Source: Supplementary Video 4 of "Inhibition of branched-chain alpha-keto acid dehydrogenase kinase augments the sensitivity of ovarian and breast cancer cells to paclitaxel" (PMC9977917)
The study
The authors test what blocking BCKDK, a kinase that restrains the breakdown of branched-chain amino acids, does to human ovarian and breast cancer cell lines treated with paclitaxel, a drug that disrupts the mitotic spindle.

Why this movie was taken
It is one of a set of example movies used to classify the behaviour of individual cells under the drugs. It shows MCF-7 breast cancer cells treated with paclitaxel and the BCKDK inhibitor DCBC. According to the methods, cells were kept in inhibitor (100 µM) for 48 h, then paclitaxel (9.5 nM) was added and imaging ran for another 24 h. MCF-7 was chosen because its cells are flat in interphase, so rounding at mitosis is easy to see. Greyscale images with no fluorescent marker mentioned; single panel. One image every 17 min; one second of video is 8.5 min of real time, so each image is held for many frames. No clock or scale bar is visible in the frames supplied.

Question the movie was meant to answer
How do the shape and division of individual cells change over time under the two drugs together?

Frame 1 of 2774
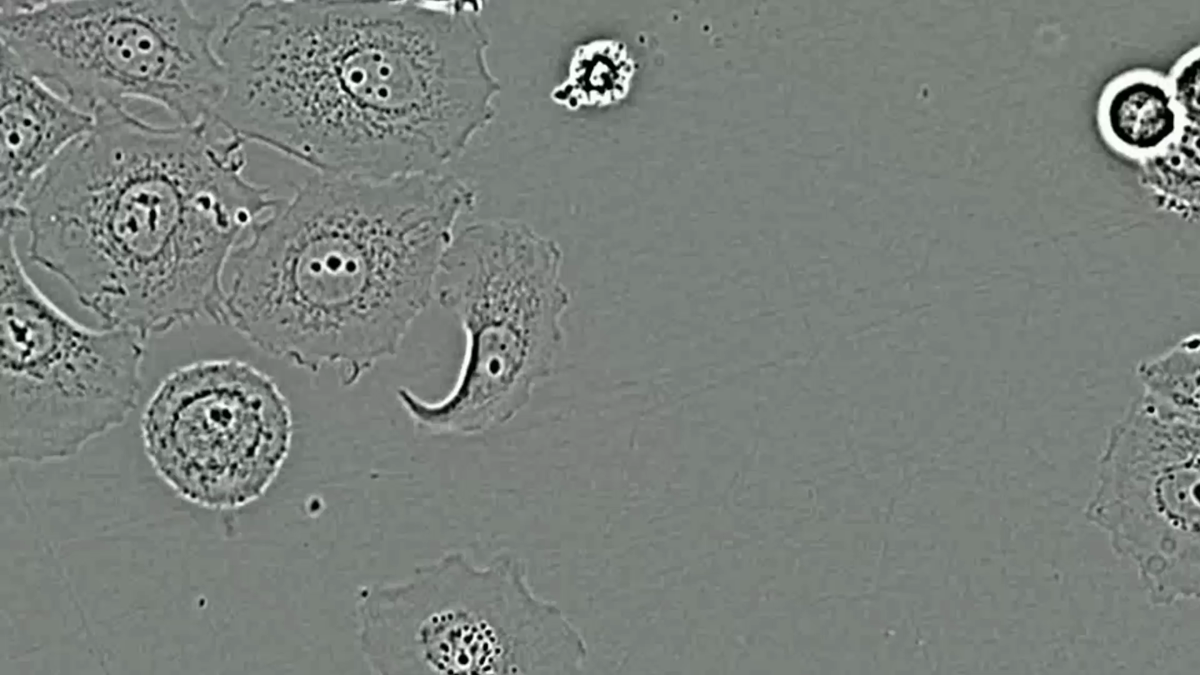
These MCF-7 cells are mostly in interphase, spread thin on the substrate. Each flat cell has an oval nucleus with one to several dense nucleoli and an intact boundary, ringed by cytoplasmic granules, probably mitochondria, lysosomes and lipid droplets; unlabelled optics cannot separate them. Normally, such a cell enters mitosis by loosening its adhesions, stiffening its actin cortex and rounding up, while the nuclear envelope breaks down and microtubules build a spindle. The spindle checkpoint delays anaphase until kinetochores are properly attached; then the cell divides and its daughters flatten. Paclitaxel stabilises microtubules and at nanomolar doses distorts the spindle, so cells may stay rounded, divide abnormally, slip back to interphase undivided, or die. DCBC should release the brake on branched-chain amino acid breakdown, and the movie asks whether these fates appear under both drugs.

At the start, the population is already mixed. One disc-shaped cell beside the cluster is compact but keeps its nuclear outline and nucleoli, so it is not in full mitosis; it may be poorly spread, respreading or about to round. A bright-rimmed sphere at the far edge could be mitotic or dying, while the small, ragged, isolated body is probably a dead cell. One still image cannot assign these to either drug.

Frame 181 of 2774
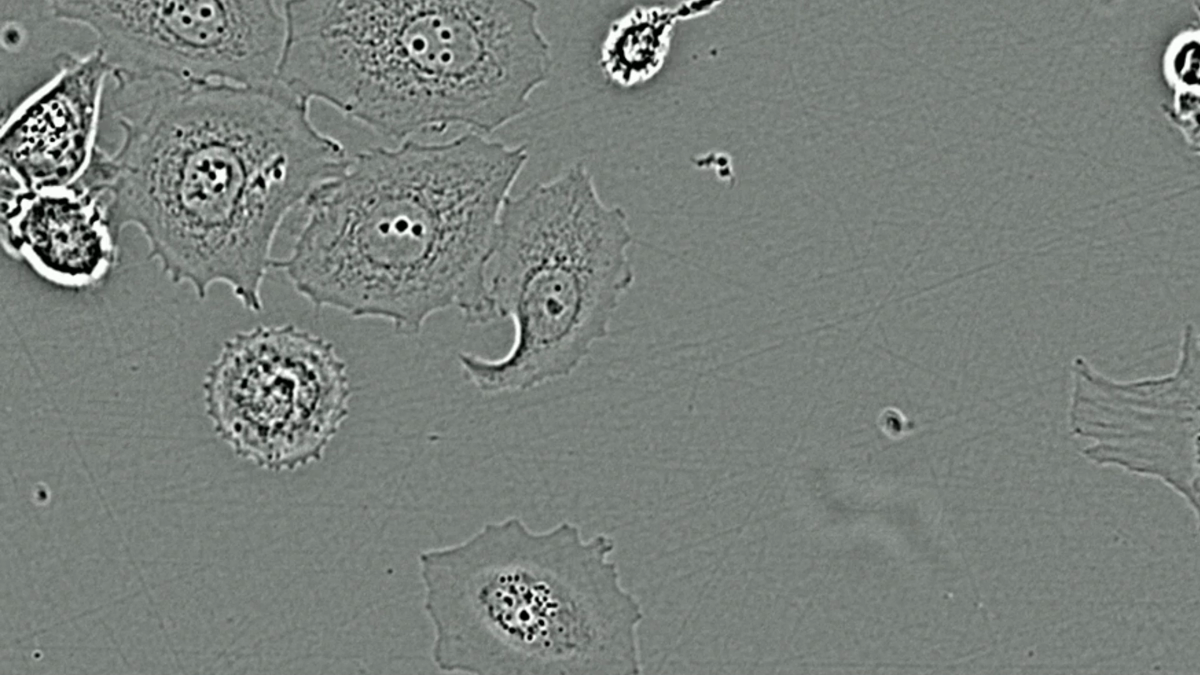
Over these three imaging intervals, about 50 minutes, two cells at the cluster's outer edge contract and lose their spread shape, while most neighbours stay in interphase. The upper one compacts first and is now angular and bright-edged, but inside it a nucleus with dense nucleoli lies beside a round, granule-packed mass, so this is not mitotic entry; the mass could be packed vesicles or perhaps an engulfed or overlying cell. The lower one was still flat, with a broad lamella, one image ago; by now it has apparently pulled in that whole lamella and balled up against its partner. Retraction within 17 minutes implies rapid adhesion release and actomyosin contraction, as in mitotic entry. However, this lower cell's outline is ragged and no aligned chromosomes are visible, so stress or early death remains possible.

The cell the authors marked with an arrow keeps its nucleus and three nucleoli, so it has not entered mitosis; its flat edge is merely remodelling. The disc-shaped cell grows short spikes around its rim, probably actin-rich protrusions or retraction fibres. Its nuclear outline is now harder to trace, but without condensed chromosomes this does not establish envelope breakdown. No division is visible.

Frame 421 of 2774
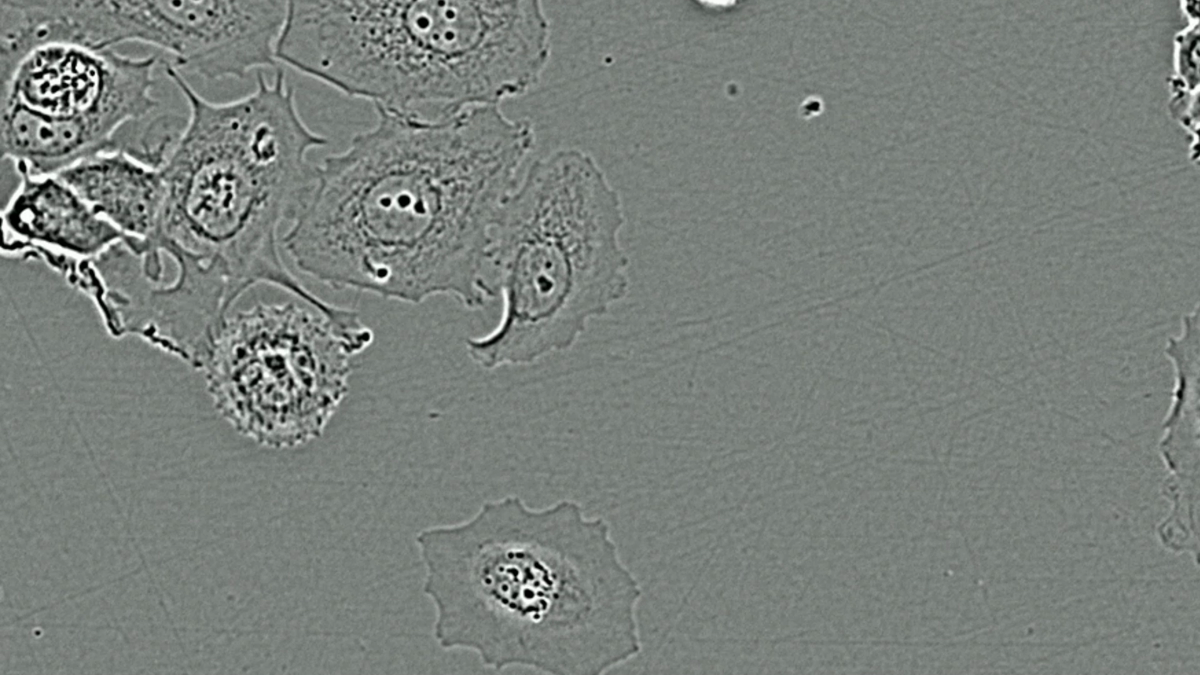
The lower of the two contracted cells was in mitosis, and it now divides. It first completes a smooth, bright-rimmed sphere, as expected when cortical tension and internal pressure peak. It holds that shape, then between one image and the next becomes two bodies separated by a sharp boundary; 17 minutes later both are flattening side by side. Rounding to cleavage took about 50 minutes, so the spindle checkpoint did not hold this cell for long. Paclitaxel could still have mis-segregated its chromosomes, which cannot be judged here.

The upper cell instead respreads, and its nucleus, still with nucleoli, is now clearly seen pressed against the round, granule-packed body. That body's smooth, curved border fits a large vacuole or an engulfed cell better than loose vesicles, and the respreading confirms that the earlier contraction was not mitotic entry.

The flat neighbour pushes a broad lamella toward the disc-shaped cell, whose rounded form persists without division. A thick, ruffled margin then appears beneath the daughters, probably a folding or retracting lamella, though its owner is unclear. The arrowed cell remains in interphase with its three nucleoli.

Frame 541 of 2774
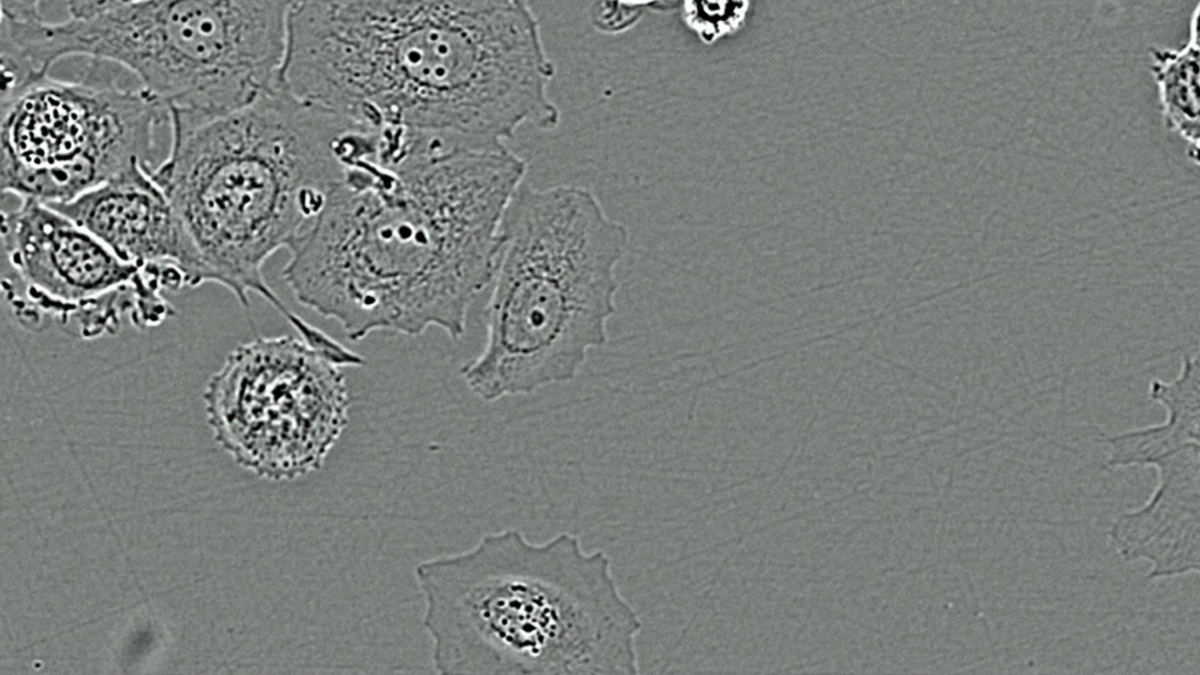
The daughters return to interphase while the flat neighbour changes where it spreads. Over these 34 minutes each daughter comes to show a nucleus-like, speckled oval, clearest in the lower one, so nuclear envelopes have probably reformed. The many dark spots may be nucleoli reassembling, but equal chromosome shares cannot be confirmed.

Within the first 17 minutes, the flat neighbour loses its broad lamella toward the disc-shaped cell, keeping only a tapering tail, and spreads into the gap on its opposite side. This probably reflects local adhesion release and contraction paired with actin-driven protrusion elsewhere. The ruffled margin collapses with the lamella. Bleb-like knobs remain around the lower daughter, which could be its own ruffling cortex or remnants of that edge.

The granule-packed body now sits against an apparently indented nucleus, which fits an engulfed cell or a large vacuole. The disc-shaped cell stays round and undivided, and the arrowed cell remains in interphase.

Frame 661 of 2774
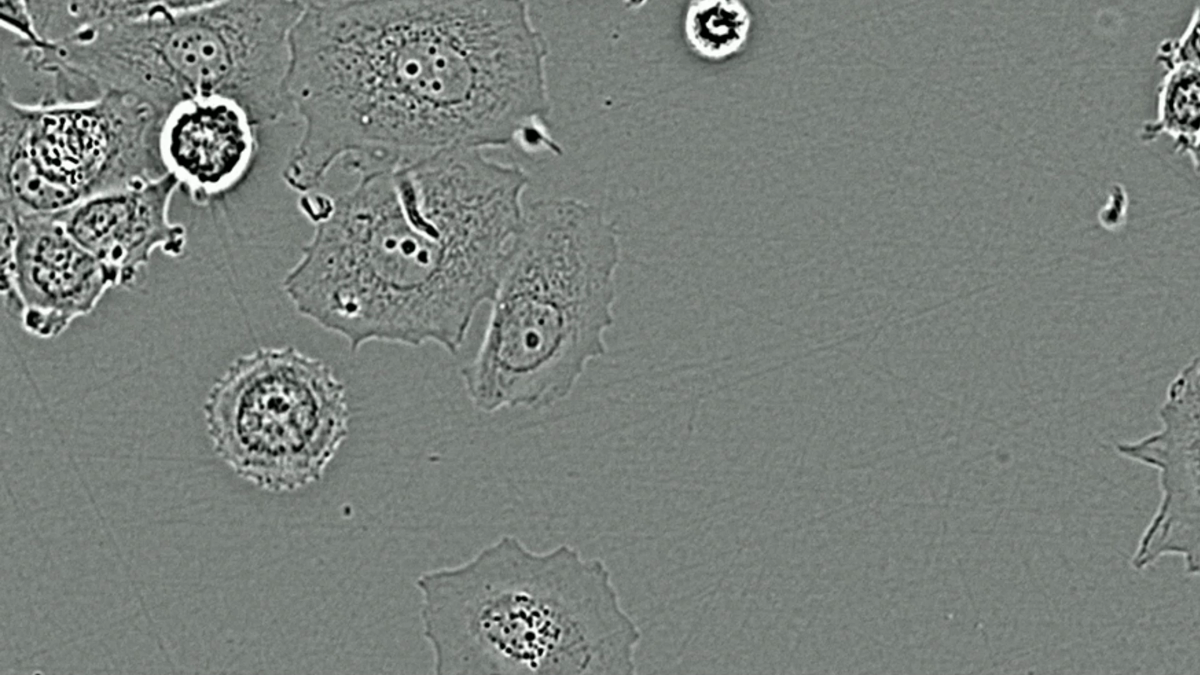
The flat neighbour has probably entered mitosis. It first re-extends a broad sheet to the disc-shaped cell, so its earlier lamella loss was not the start of rounding; meanwhile its nuclear boundary blurs and its contents coarsen, possibly prophase. Within the next 17 minutes it abandons its whole footprint and becomes a smooth, bright-rimmed sphere. Fine straight lines crossing the vacated substrate are probably retraction fibres, which in other cultured cells keep a rounded mitotic cell anchored and can guide spindle orientation. The smooth outline argues against blebbing death, but no chromosome plate is visible, so its spindle's condition and fate remain open.

The daughters continue their return to interphase: most of the lobed fringe disappears and each shows a clearer speckled nucleus. The disc-shaped cell now reveals a defined nuclear outline with a dense nucleolus inside, strengthening the view that it is a poorly spread interphase cell rather than one arrested in mitosis. The arrowed cell still has not entered mitosis.

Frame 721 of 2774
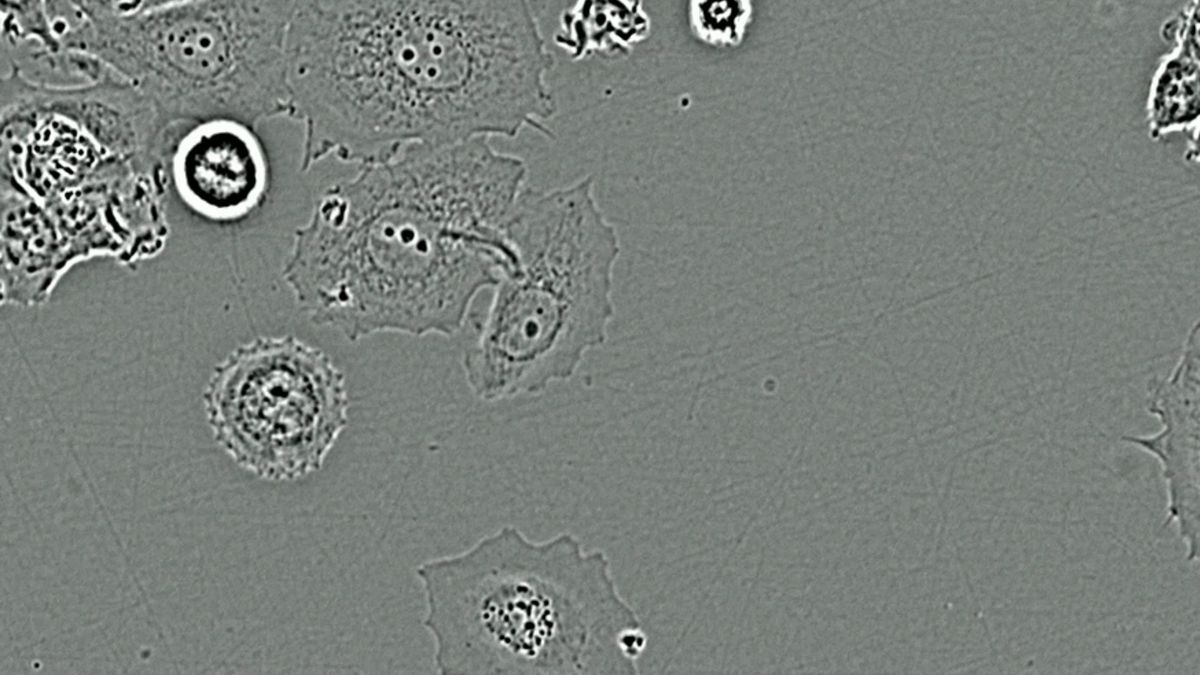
The rounded neighbour is in mitosis, and its chromosomes have probably gathered at the spindle equator. In the one image interval since it balled up, its coarse contents give way to a dense, slightly irregular bar between two clearer zones, as expected for a metaphase plate seen edge-on with spindle on either side. This supports the earlier reading and suggests that the spindle is at least roughly bipolar despite paclitaxel. A few misaligned chromosomes could still be hidden, and even one unattached kinetochore can delay anaphase. The cell's smoother rim fits a tense cortex, and fine fibres still run from it across its old footprint.

The daughters extend thick, folded ruffles along their free edges as they respread, which hides their shared border and nuclei. The disc-shaped cell and the arrowed cell remain undivided. A ragged, granular body newly visible at the upper edge may be a dying cell or drifting remains, but its origin was not seen.

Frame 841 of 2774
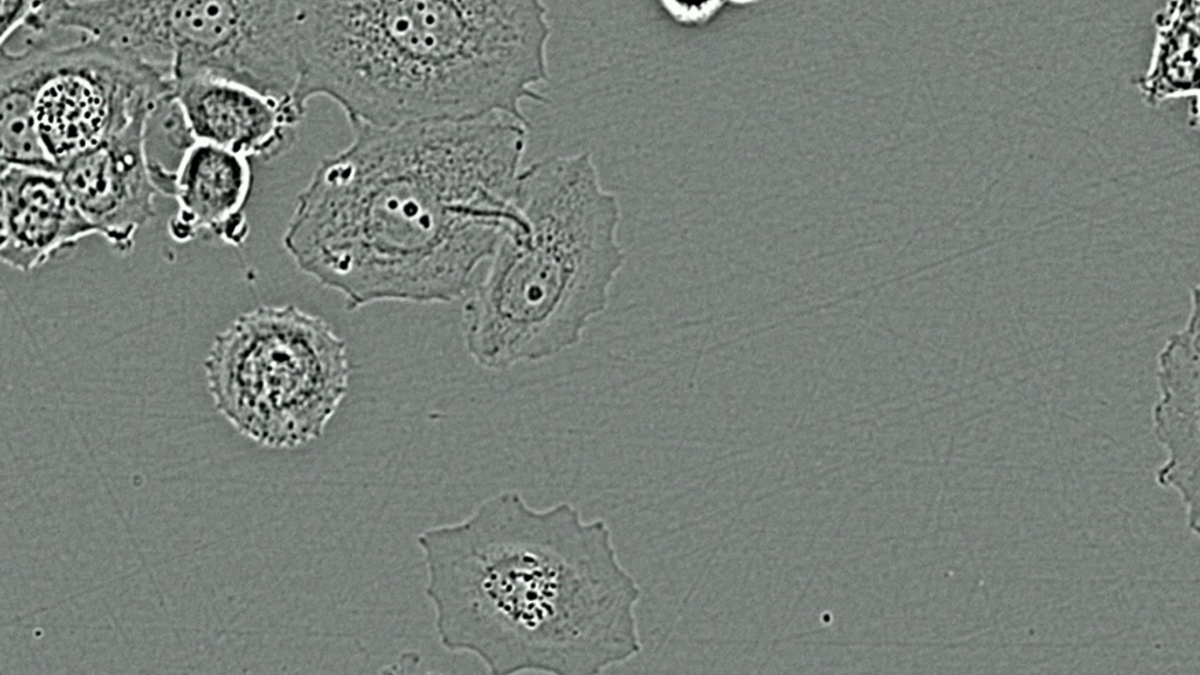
The mitotic neighbour satisfies its spindle checkpoint and divides in two. Within 17 minutes of showing a metaphase plate, it elongates and pinches at its middle, with a dense bar, probably a segregated set of chromosomes, toward each end. This is late anaphase, when the spindle midzone positions an actomyosin ring between the separated sets. The split supports a bipolar spindle, though lagging chromosomes would be hard to see. The division axis lies about 60° from the plate seen one image earlier, rather than 90°, so the spindle probably turned by about 30° before furrowing. It ends close to the fibre trailing toward the disc-shaped cell, consistent with retraction fibres guiding the spindle, as reported in HeLa cells (PMC4910015).

After another 17 minutes, two similar-sized daughters sit against a sharp shared border and lose their bright, spherical rims. Knobs at their outer ends are probably blebs from a relaxing cortex. Rounding to furrowing took about 34 minutes, so this cell too escaped prolonged arrest.

The earlier daughters now lie flatter, with nuclei easier to see. The granule-packed body becomes round and sharply bounded, still fitting an engulfed cell or vacuole. The disc-shaped and arrowed cells remain undivided.

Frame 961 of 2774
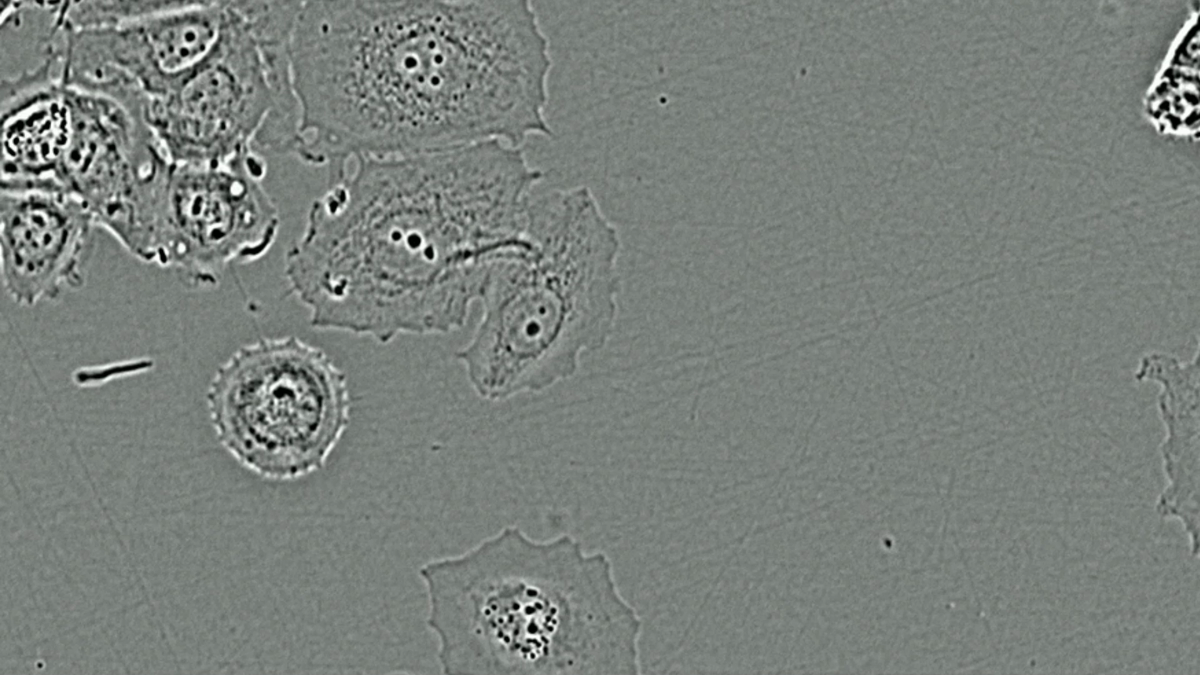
The second pair of daughters exits mitosis and rebuilds an interphase architecture. Within 17 minutes both lose their rounded form and flatten against the surrounding cells, as expected when falling CDK1 activity lets the cortex relax and adhesions reform. The blebs on the lower daughter give way to thick ruffles along its free margin, probably actin-driven protrusion. By the next image these have mostly subsided, and small bright vesicles lie near its nucleus and edge, possibly macropinosomes, though lipid droplets would look similar.

The daughters' speckled centres mature differently: the lower nucleus gains a clearer outline and a few dense bodies, probably coalescing nucleoli, while the upper stays finely speckled. Neither is obviously fragmented, but small micronuclei or unequal chromosome shares could be missed.

An older cell beside them also thins its ruffled edge. The granule-packed body deforms from round to oval, so it is compliant. The disc-shaped cell shows a clearer granular ring around its nucleolus-bearing centre, and it and the arrowed cell remain undivided.

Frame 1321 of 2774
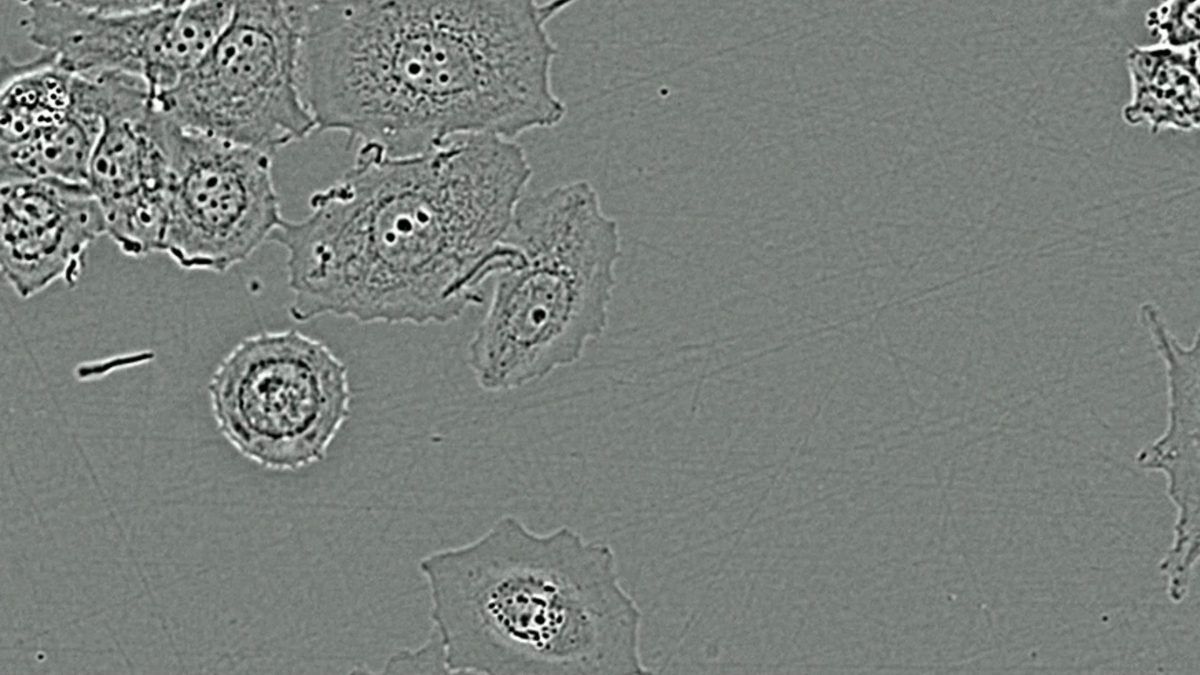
The recent daughters complete their return to interphase, and over about 100 minutes no cell clearly enters mitosis. In the lower daughter of the second division, many nuclear specks give way to a few large, dense bodies inside a smoother oval outline. This fits nucleoli coalescing as ribosomal RNA transcription resumes. The nucleus looks single, although paclitaxel-induced micronuclei could still be hidden.

This daughter first ruffles vigorously along its free edge while a gap opens beside it. Within roughly 50 minutes the gap largely closes, the ruffles thin, and the cell flattens until it touches the arrowed cell. Actin ruffling has probably given way to spreading and contact, though no junction can be seen and the contact may not last.

The granule-packed body, dense until the last image, now looks looser, with separate bright vesicles and a clearer nucleus beside it. Breakdown of engulfed material is possible, as is a change in focus. The disc-shaped cell keeps its nuclear ring and nucleolus, and the arrowed cell stays in interphase, its folded border with its neighbour persisting.

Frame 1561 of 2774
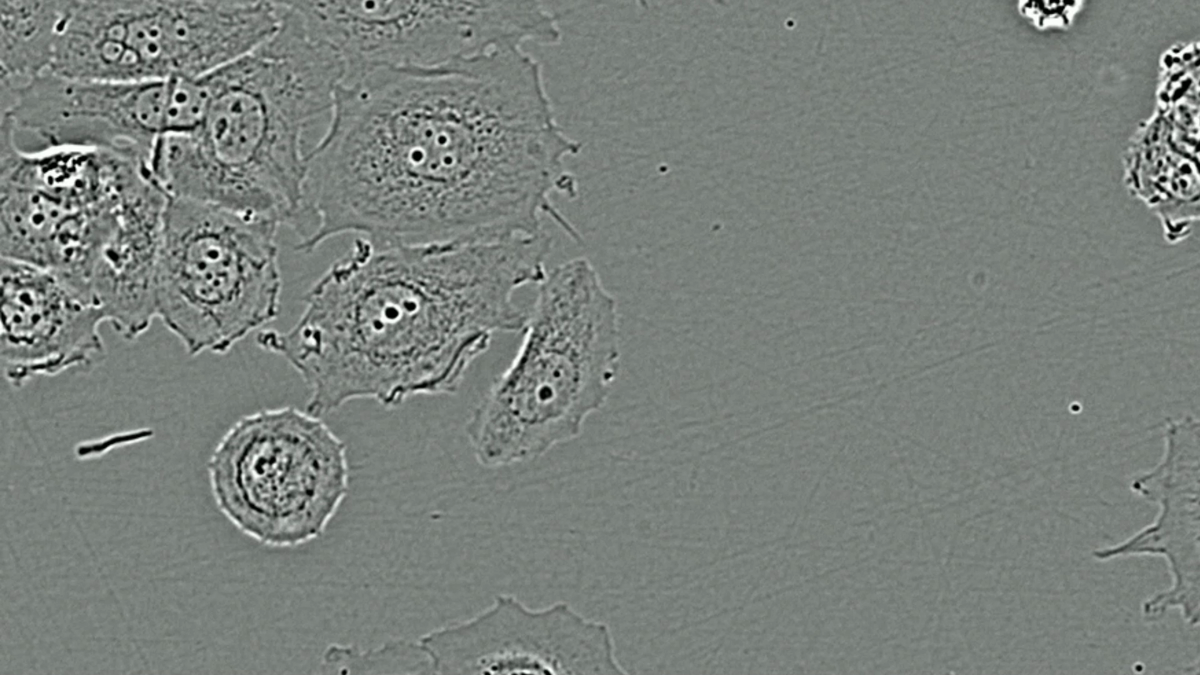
Over about 68 minutes no cell rounds up or divides, so the activity is in contacts and cell shape. The lower daughter of the second division releases the arrowed cell within 17 minutes, and the two edges later approach across a narrow gap, so their contact was brief. At the same step a sharp crease crosses its nuclear region. The cell stays flat, so this is not a metaphase plate but probably a nuclear fold or a ruffle passing above. It weakens in the next images, and the cell ends with one rounded nucleus containing several nucleoli.

The arrowed cell's folded border opens out as its outer neighbour peels partly away, rejoins and separates again, consistent with weak, renewable adhesions. It remains in interphase, and the disc-shaped cell still persists undivided.

The granule-packed body tightens into a bright-rimmed sphere, then flattens again. This reversibility weakens the idea that it is being broken down and fits a deformable vacuole or an engulfed or overlying cell.

